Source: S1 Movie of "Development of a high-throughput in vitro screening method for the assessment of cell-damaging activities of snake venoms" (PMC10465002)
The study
The authors expose RPTEC/TERT1 cells, an immortalised human renal proximal tubular line grown as a monolayer in 96-well plates, to venoms of ten viper and elapid species, and assess the cells with microscopy and cellular assays.

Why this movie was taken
It is a high-magnification view of cells in 100 μg/mL venom of Echis ocellatus (West African carpet viper). Imaging used an Operetta CLS high content imager with a 63X objective. Grey is brightfield; blue is Hoechst 33342, a cell-permeable DNA stain for nuclei. The cells were also incubated with propidium iodide (orange in the paper's figures), which does not cross an intact plasma membrane; the caption does not say which channels the movie includes. Single panel, with no clock or scale bar visible in the frames supplied. The caption gives 30–60 min, 15 images 2 min apart, played at 1 frame per second; the file has 13 frames, about 7 distinct, so exact frame times are uncertain.

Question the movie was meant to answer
Does the appearance or arrangement of the cells change over time in this venom, and if so, how and where?

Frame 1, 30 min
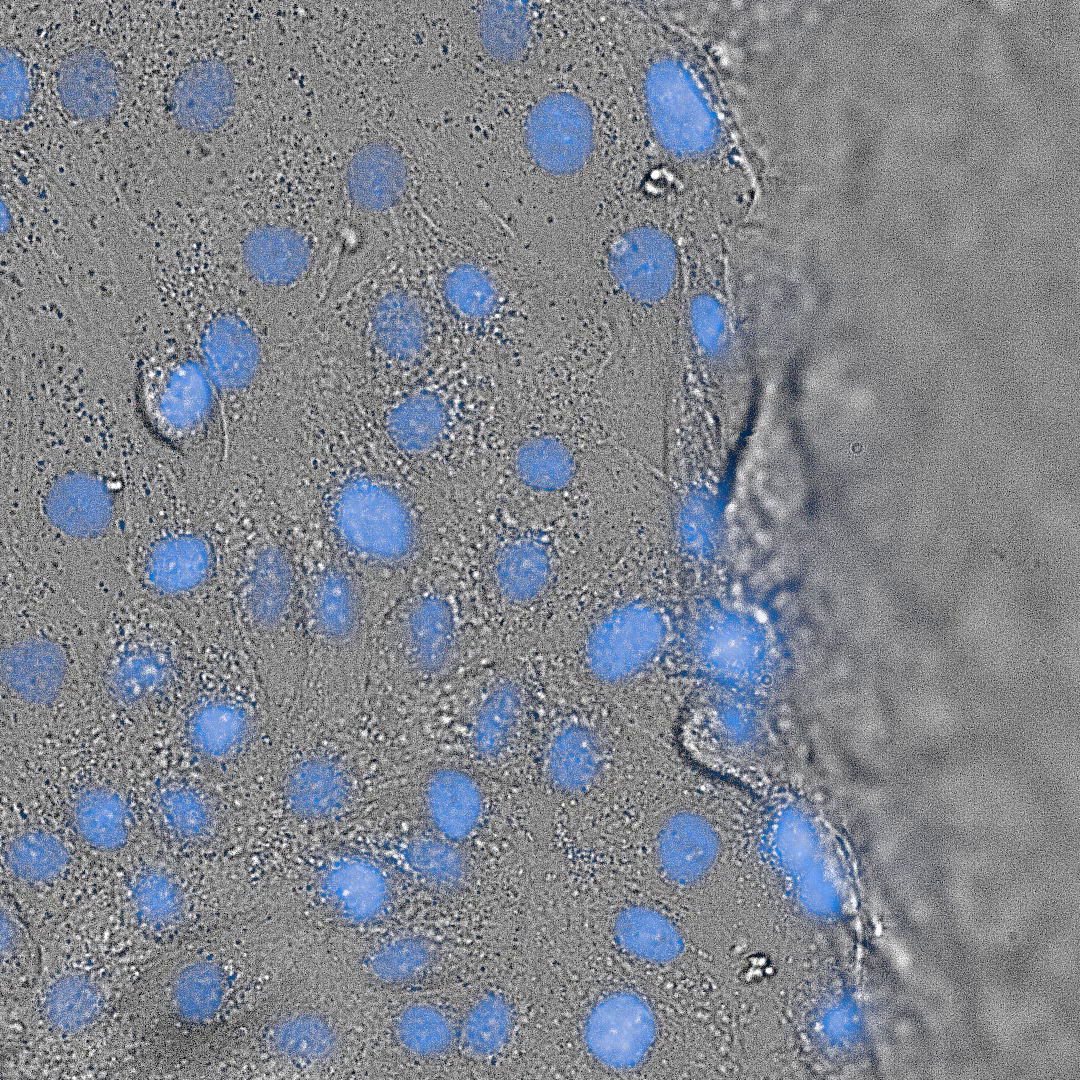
These RPTEC/TERT1 cells are a human proximal tubule epithelium. Such cells normally form a sealed, flat sheet that transports solutes and fluid, held to its neighbours by tight and adherens junctions and to the matrix beneath by integrins, with actomyosin keeping the sheet under tension. Echis ocellatus venom is known to be rich in metalloproteinases that cut matrix proteins, along with phospholipases A2, serine proteases and C-type lectin-like proteins. The experiment therefore asks whether the venom breaks the cells' membranes or their attachments.

After 30 min in venom, most of the epithelium is still spread: oval nuclei lie in one focal plane, with granular organelles around many of them and fine cytoplasmic fibres, probably actin bundles, between. Yet the sheet already ends at an irregular margin, where cells look thick and folded and some nuclei are blurred, so part of the border probably has lifted off the substrate. Beyond it, no nuclei are in focus; the ground may be bare, or cells may be lying above the focal plane. One interior cell is rounded up with a bright nucleus.

No propidium iodide signal is evident, but that shows intact membranes only if the channel was included. Whether the venom made this margin cannot be judged from one frame.

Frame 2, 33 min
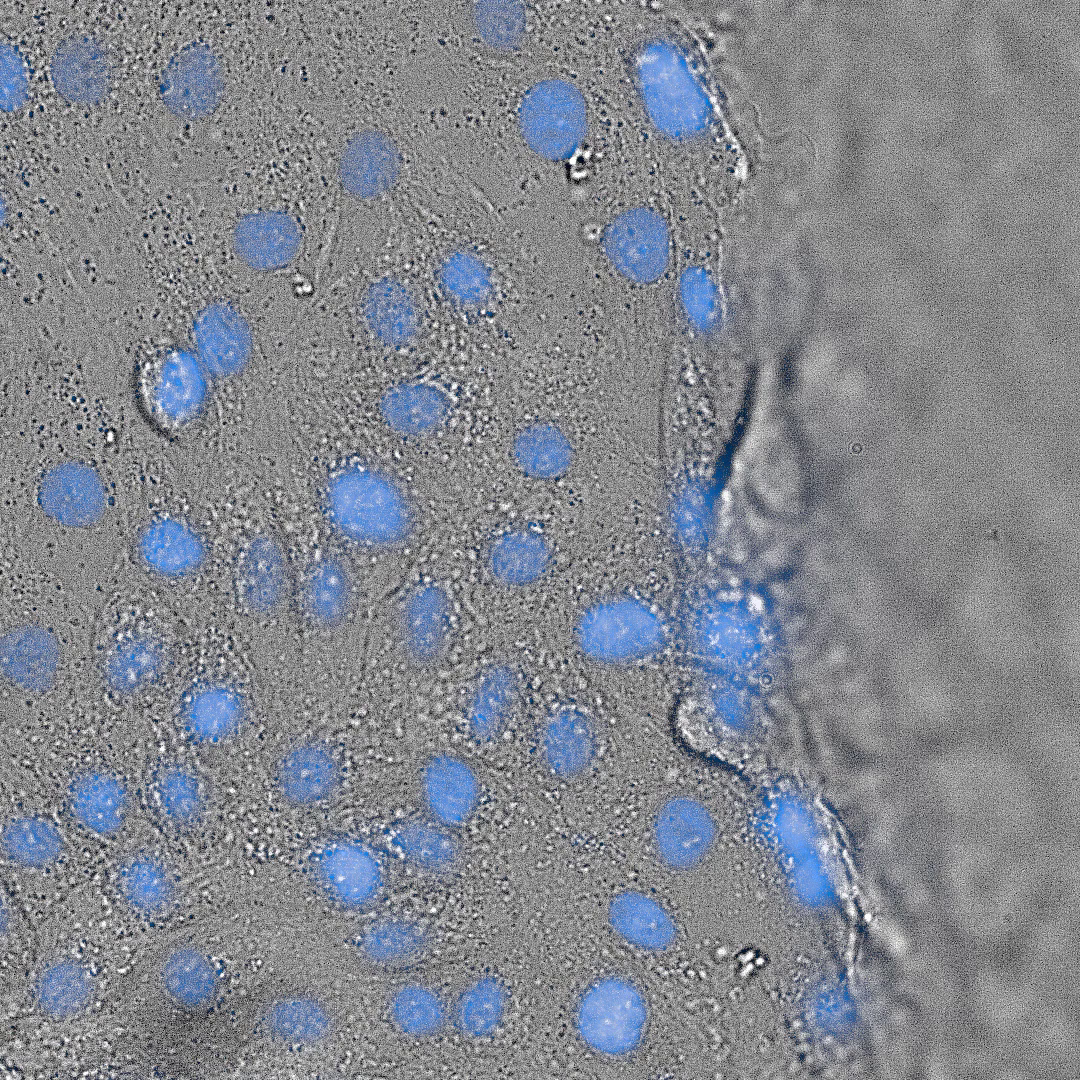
The epithelium still holds together over these few minutes, and the visible changes are concentrated at its free border. Beside the uppermost border nucleus, the fine cell edge has drawn in toward that nucleus and become thicker and brighter, as expected if a cell loses some grip on its matrix and its actomyosin pulls in the slack. Near the lowest border nucleus the cell has blurred and its Hoechst signal has fallen by about a quarter while interior nuclei stay steady, so it has probably risen out of the focal plane. The folded cells between them keep their arrangement, though one shows more granular texture.

Interior nuclei keep nearly the same neighbours and shift together. Most of that shift is stage drift, because small marks on the plate shift too; only about a tenth of a nuclear diameter is left over, a hint that the sheet is sliding along its margin. Nuclear size and outline are essentially unchanged. Perinuclear granules rearrange, probably by ordinary organelle traffic, and the rounded cell stays in place. With no obvious nuclear swelling or general cell collapse, weakened attachment fits better than widespread lysis, but the venom enzyme responsible cannot be identified here.

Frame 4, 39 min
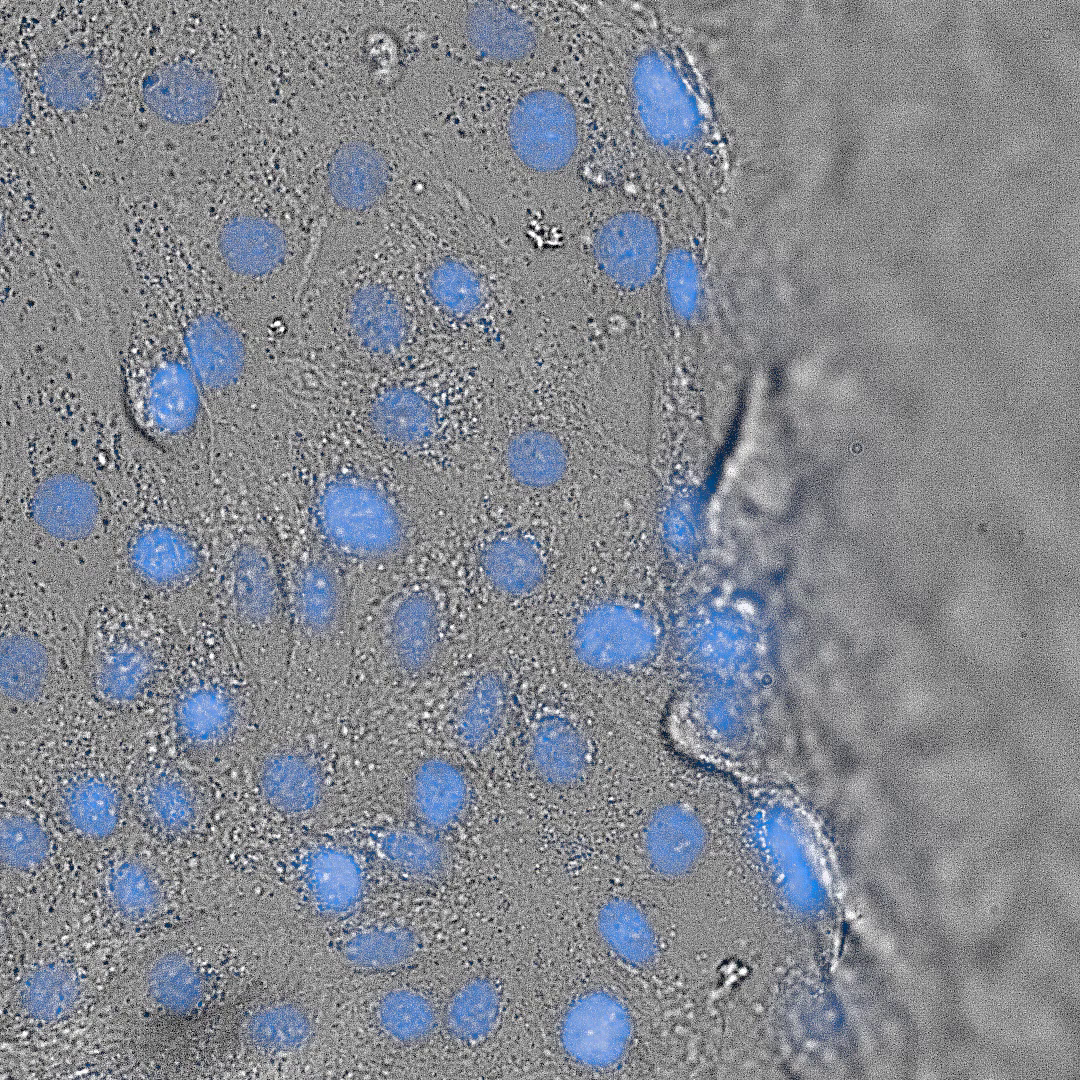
The epithelium stays joined through these six minutes, and its border is remodelling slowly rather than peeling away. The clearest relative movement is in the narrow border cell just below the uppermost border nucleus. Its nucleus slides along the edge toward its inward neighbour by about a third of a nuclear diameter, keeping its width, as if adhesion on one side is weakening while junctions and actomyosin on the other still pull. Higher up, the edge I described as thickened is now thinner and beaded, so a simple steady contraction was too neat; the membrane there is probably folding and retracting irregularly.

The folded cells keep their place at the margin, and the lowest border cell goes on fading, to about half its signal at 33 min. Nearly all nuclei, at the border and inside, also share a displacement that small marks on the plate do not: relative to those marks the whole sheet has slid about a quarter of a nuclear diameter along its margin, toward the lowest border cell. Its grip is therefore already yielding well inside the border, while cell–cell contacts keep neighbours together. Interior nuclei stay oval and unswollen, with fibres and granules around them, which argues against widespread lysis so far. The rounded interior cell has a less conspicuous bright rim, but it has not detached.

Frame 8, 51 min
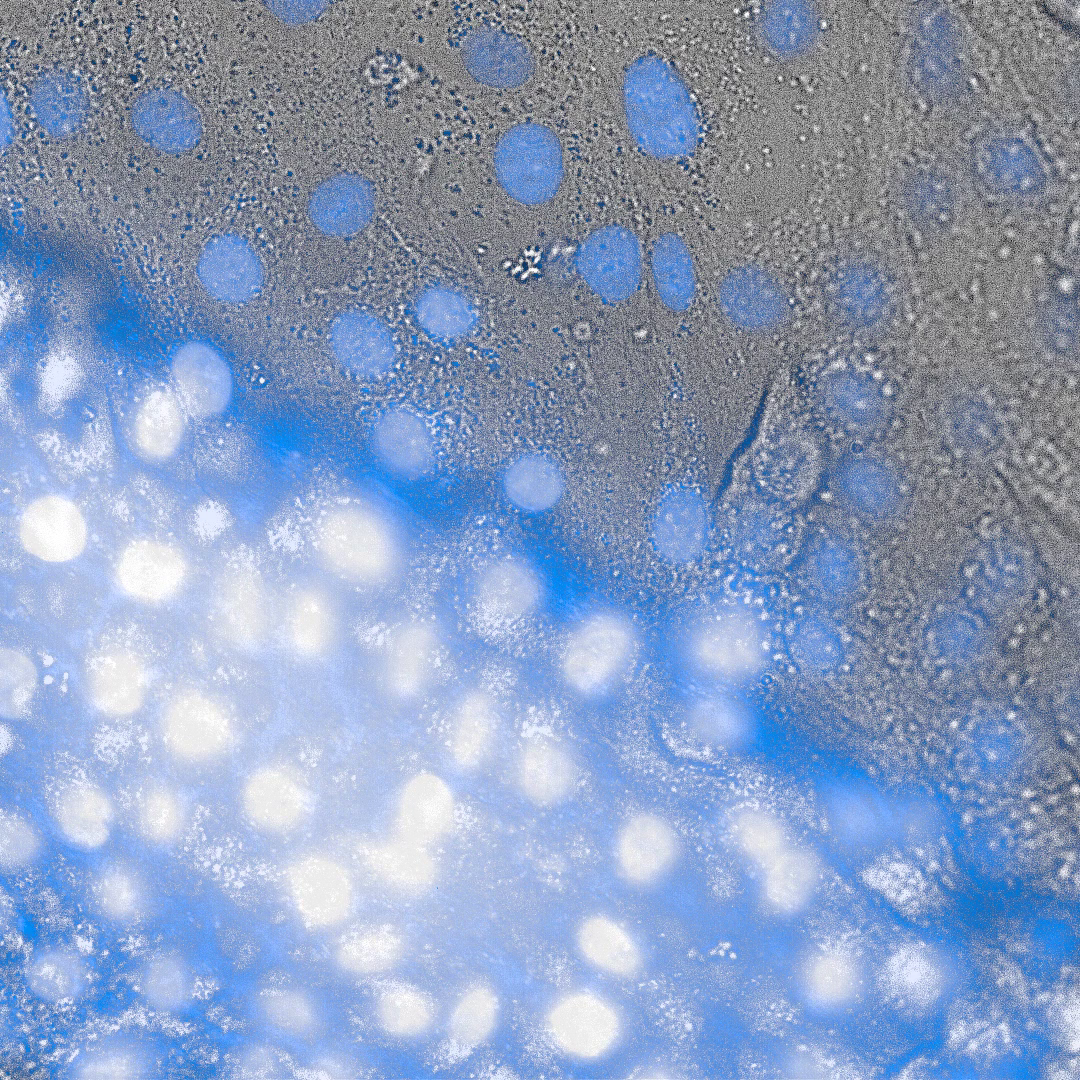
The epithelium first loosens further at its border and then rearranges sharply, while many of its original cells remain in place. The elongated border cell just above the lowest one blurs and loses nearly half its Hoechst signal, and the lower folded cell dims too, although interior nuclei stay steady; border cells are probably rising off the plate one after another. Then, within the last few minutes, a field of nuclei with granular cytoplasm comes near focus beyond the former margin. Migration could hardly fill that space so fast, so these cells were probably a lifted part of the sheet that has come down or flattened. My "free border" was therefore probably a fold or the foot of a raised flap, and the cleft and folded cells still mark it.

Meanwhile, intense diffuse Hoechst signal with an oblique edge covers the inward cells, whose nuclei keep a recognisable pattern beneath it. A detached sheet folded or floating overhead would explain this; widespread DNA release fits less well with the distinct nuclei. Saturation there prevents any reading of nuclear condensation or propidium iodide uptake.

Relative to marks on the plate, upper and middle interior nuclei have slid about half a nuclear diameter toward the lowest ones, which end nearly where they began, so the monolayer itself is shortening. This suggests lost matrix anchorage with cell–cell junctions partly holding, possibly through venom metalloproteinases.

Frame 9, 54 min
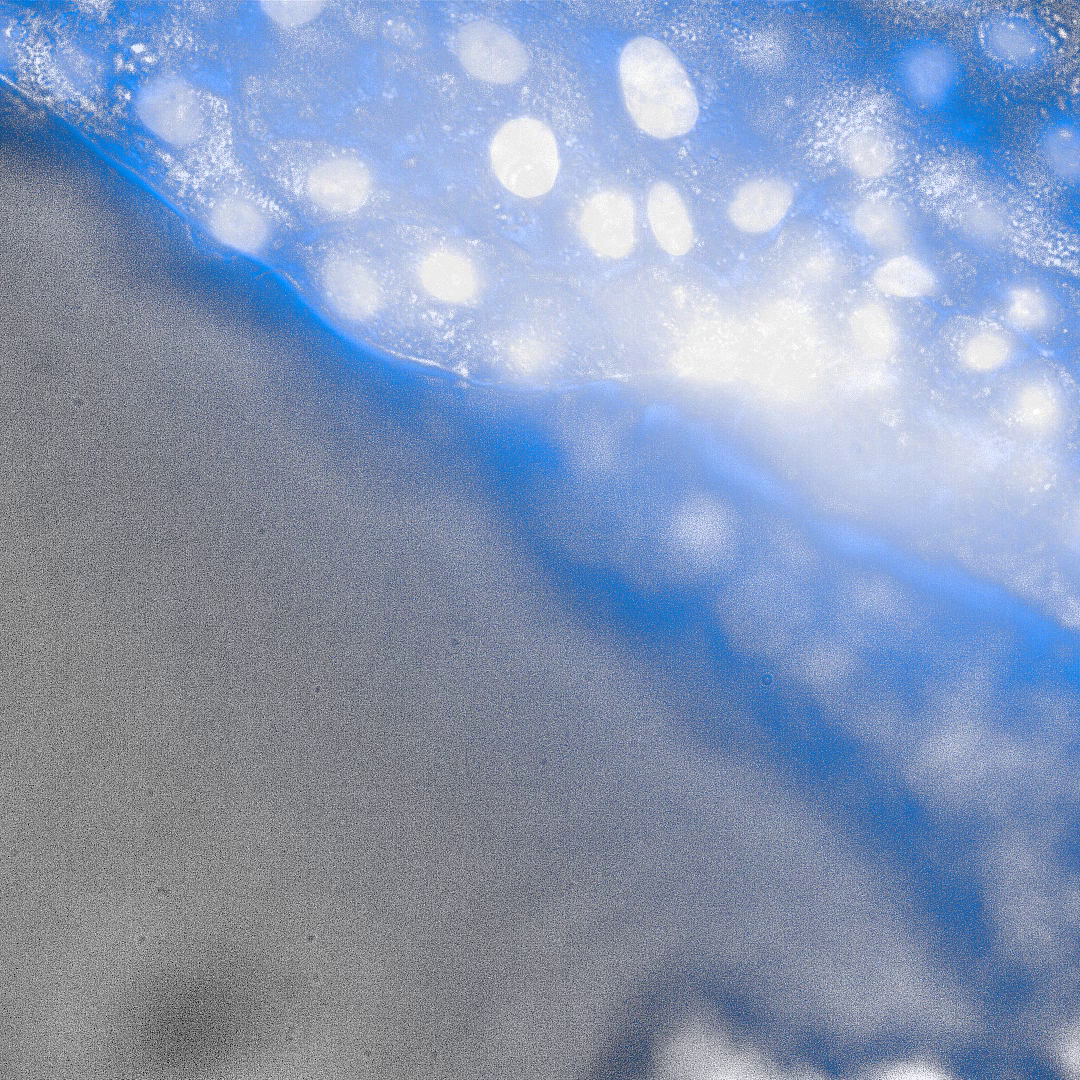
The epithelium has torn free over a wide area and recoiled as a connected sheet. The crowded cells seen at 51 min have left the focal plane, exposing apparently bare ground, and the remaining sheet ends in a smooth, curved edge, as expected for an edge under tension with its junctions still holding. Nuclei far from this edge barely move and keep their neighbours, whereas those closer shift inward progressively more. The far cells therefore probably remain anchored while the detached part shortens.

Near the former cleft, cells and granular cytoplasm have merged into a dense mass, probably piled or folded tissue. Blurred nuclei beyond the edge suggest a flap hanging above the substrate. The haze now lies over the remaining cells, consistent with the flap folding over them, although display scaling could contribute.

Surviving nuclei keep their oval outlines, favouring lost matrix anchorage over wholesale lysis. Metalloproteinase digestion is plausible but untested here, and membrane integrity remains unreadable.

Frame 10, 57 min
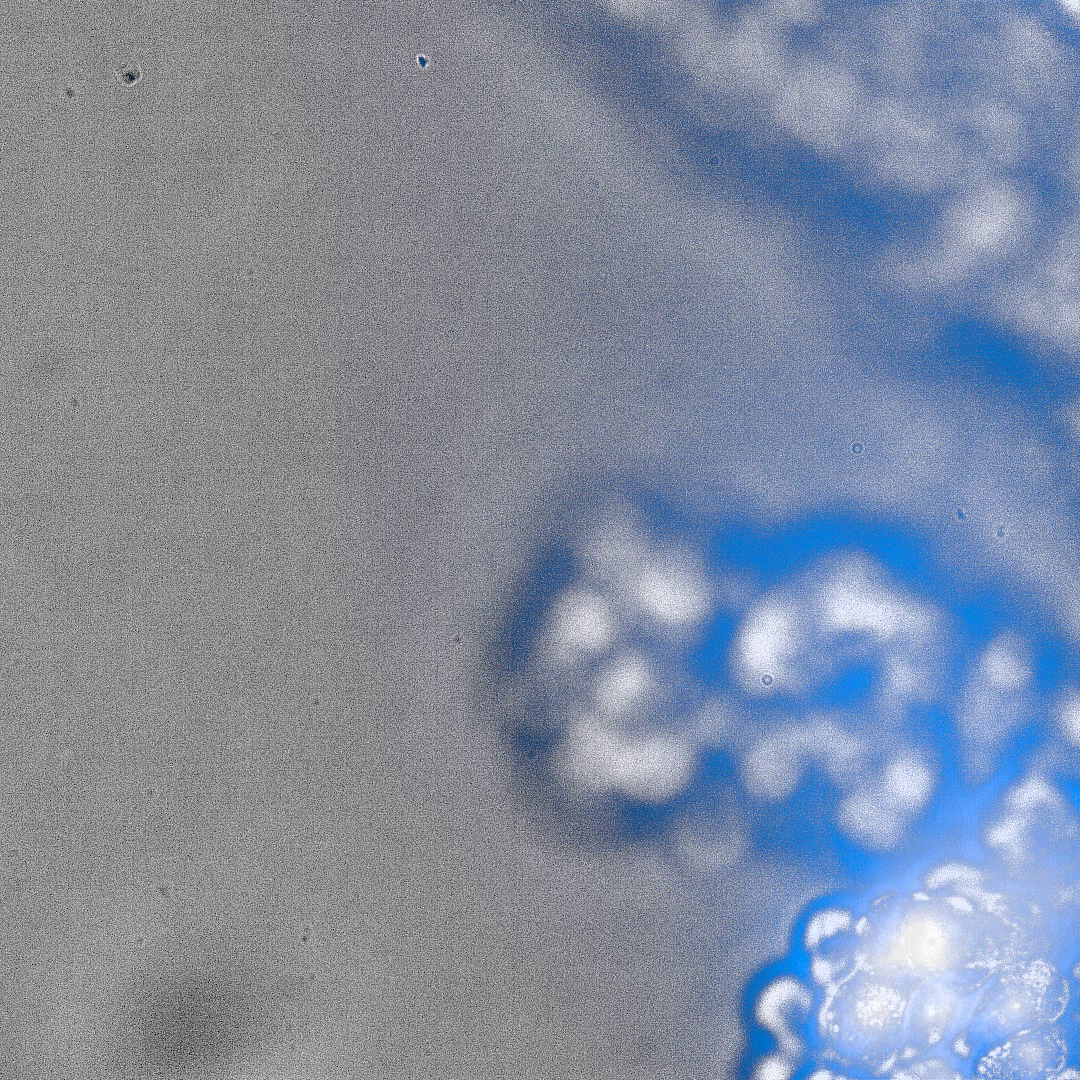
The last attached part of the epithelium has now let go: within about three minutes the flat cells with their oval nuclei and smooth, tense edge have left this plane, leaving bare substrate on which small marks are in focus. One mark that lay among the upper cells before release is still in the same place, so the stage did not carry the cells away; the far cells I took to be anchored held only briefly. Blurred bright patches still clustered out of focus suggest that parts of the sheet float or hang together, so cell–cell contacts outlast attachment to the matrix.

Another cell mass has come into view. Its blurred part matches the clump at the field's border at 54 min, which has since travelled roughly nine nuclear diameters, so this tissue was already loose. In the part that is in focus, cells are compact and rounded, with granular contents and smooth lobes around the outside. Without matrix grip, actomyosin would pull cells into such aggregates; the lobes may be blebs, from cortical contraction or membrane injury, or simply rounded cells.

This strengthens the case for detachment, probably by matrix-cutting metalloproteinases, but cannot show whether these cells are still alive.

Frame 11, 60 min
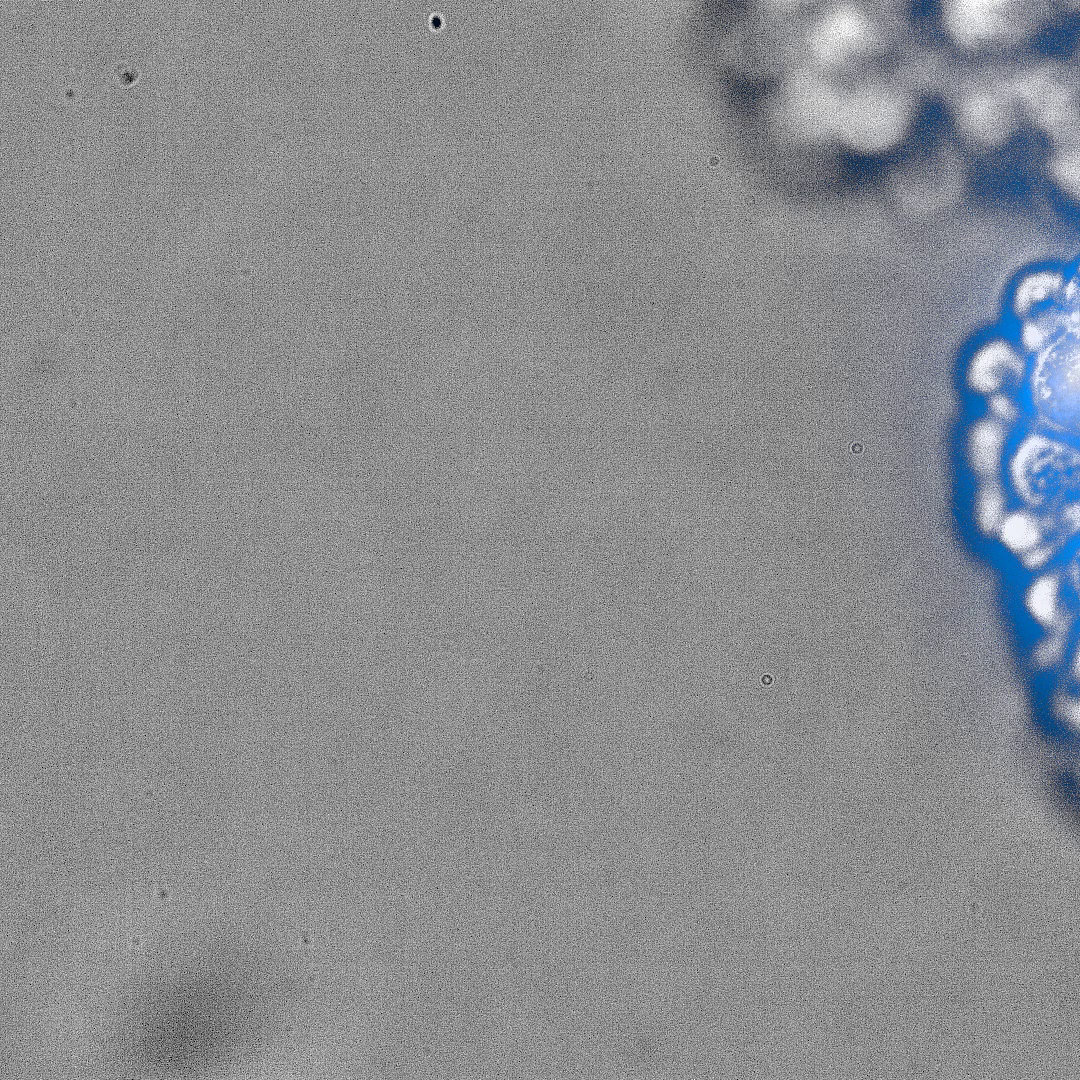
The detached epithelium is now drifting as one loose aggregate instead of crawling or continuing to peel. The sharply focused lobed mass and the blurred clump beside it have moved about twelve nuclear diameters in the same direction, keeping their spacing. Marks on the plate have hardly moved, and earlier, while the stage was drifting, those marks drifted with it; a stage shift therefore cannot explain the motion. Fluid motion probably carries the aggregate, although a pull from attached tissue outside the field is possible. The two parts, which I treated separately at 57 min, are probably one folded piece at different heights, and the blurred bright patches are more likely rounded cells or lobes than bare nuclei.

Cell–cell contacts evidently still hold. The peripheral lobes keep recognisable shapes over about three minutes, which suggests stable swellings or rounded cells over rapidly cycling blebs. Granular rounded cells lie inside them, with diffuse Hoechst signal around.

No attached cells remain visible on the exposed ground. Detachment of a connected sheet fits loss of matrix anchorage, plausibly by venom metalloproteinases, but neither the enzyme nor cell viability is established here.

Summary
RPTEC/TERT1 cells form a sheet under actomyosin tension, gripped by junctions to one another and by integrins to the matrix. From 30 to 39 min (times approximate) the sheet stayed largely spread, with oval, unswollen nuclei and local folding and retraction at an apparent border. It was already slipping: measured against marks on the plate, it slid about a third of a nuclear diameter along its margin, while border cells began to lift. By 51 min more border cells had faded out of focus and cells had appeared beyond that border, so it was probably a fold or raised flap. Intense Hoechst haze, probably from an overlying detached sheet, covered much of the field, and the monolayer had shortened unevenly. At 54 min the sheet had recoiled, leaving apparently bare ground and a smooth, curved edge. By 57 min no flat cells remained in view, only compact, lobed aggregates, which moved together by 60 min and then left the field except for one blurred corner. The plate marks hardly moved during this, so the tissue, not the stage, travelled. Loss of matrix anchorage before loss of cell–cell cohesion fits best, plausibly through venom metalloproteinases, which cut laminin, type IV collagen and fibronectin in vitro (PMC5086664).

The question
Yes, partly answered. Cell arrangement changes clearly: a spread, slowly sliding monolayer (30–39 min) deforms (51 min), recoils (54 min) and is replaced in view by compact aggregates over bare ground (57–60 min). Shape change begins locally near the fold, on top of a small slide of the whole sheet, and release then involves the whole field. Individual appearance changes less until release, when rounded, lobed cells appear, though they cannot be matched to earlier ones. The movie does not show that venom caused this, because it has no untreated control or pre-venom frames. It also cannot establish the mechanism or cell death: no orange propidium iodide signal appears in any frame, unlike the paper's *Naja mossambica* movie, where it spreads from cell to cell, but this channel may simply not be included here. Haze saturates part of the field, and the file has 12 distinct frames and one repeat instead of 15, so timing stays uncertain.

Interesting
First, the sheet leaves as connected pieces, so junctions seem to outlast matrix attachment. I am fairly confident of the cohesion, less of the cause. In human keratinocytes, marimastat reduced the toxicity of this venom while the phospholipase inhibitor varespladib did not (PMC10721902). Staining laminin, collagen IV, integrins and E-cadherin over time, with and without marimastat, would test it here.

Second, the sheet slides over the plate well before it lets go, and between 39 and 51 min upper nuclei move about half a nuclear diameter toward the lowest ones, which end nearly in place. The sheet may shorten under its own tension as anchorage fails patchily. I am confident of the motion, since plate marks exclude stage drift, but a flap could also drag it. Blebbistatin and traction-force imaging would separate these.

Third, the aggregate's peripheral lobes keep recognisable shapes from 57 to 60 min. They could be stable blisters from membrane injury, stalled blebs or simply rounded cells; I am unsure. Faster confocal imaging with membrane and actin markers, separate propidium iodide and caspase readouts, and replating for recovery would distinguish them.

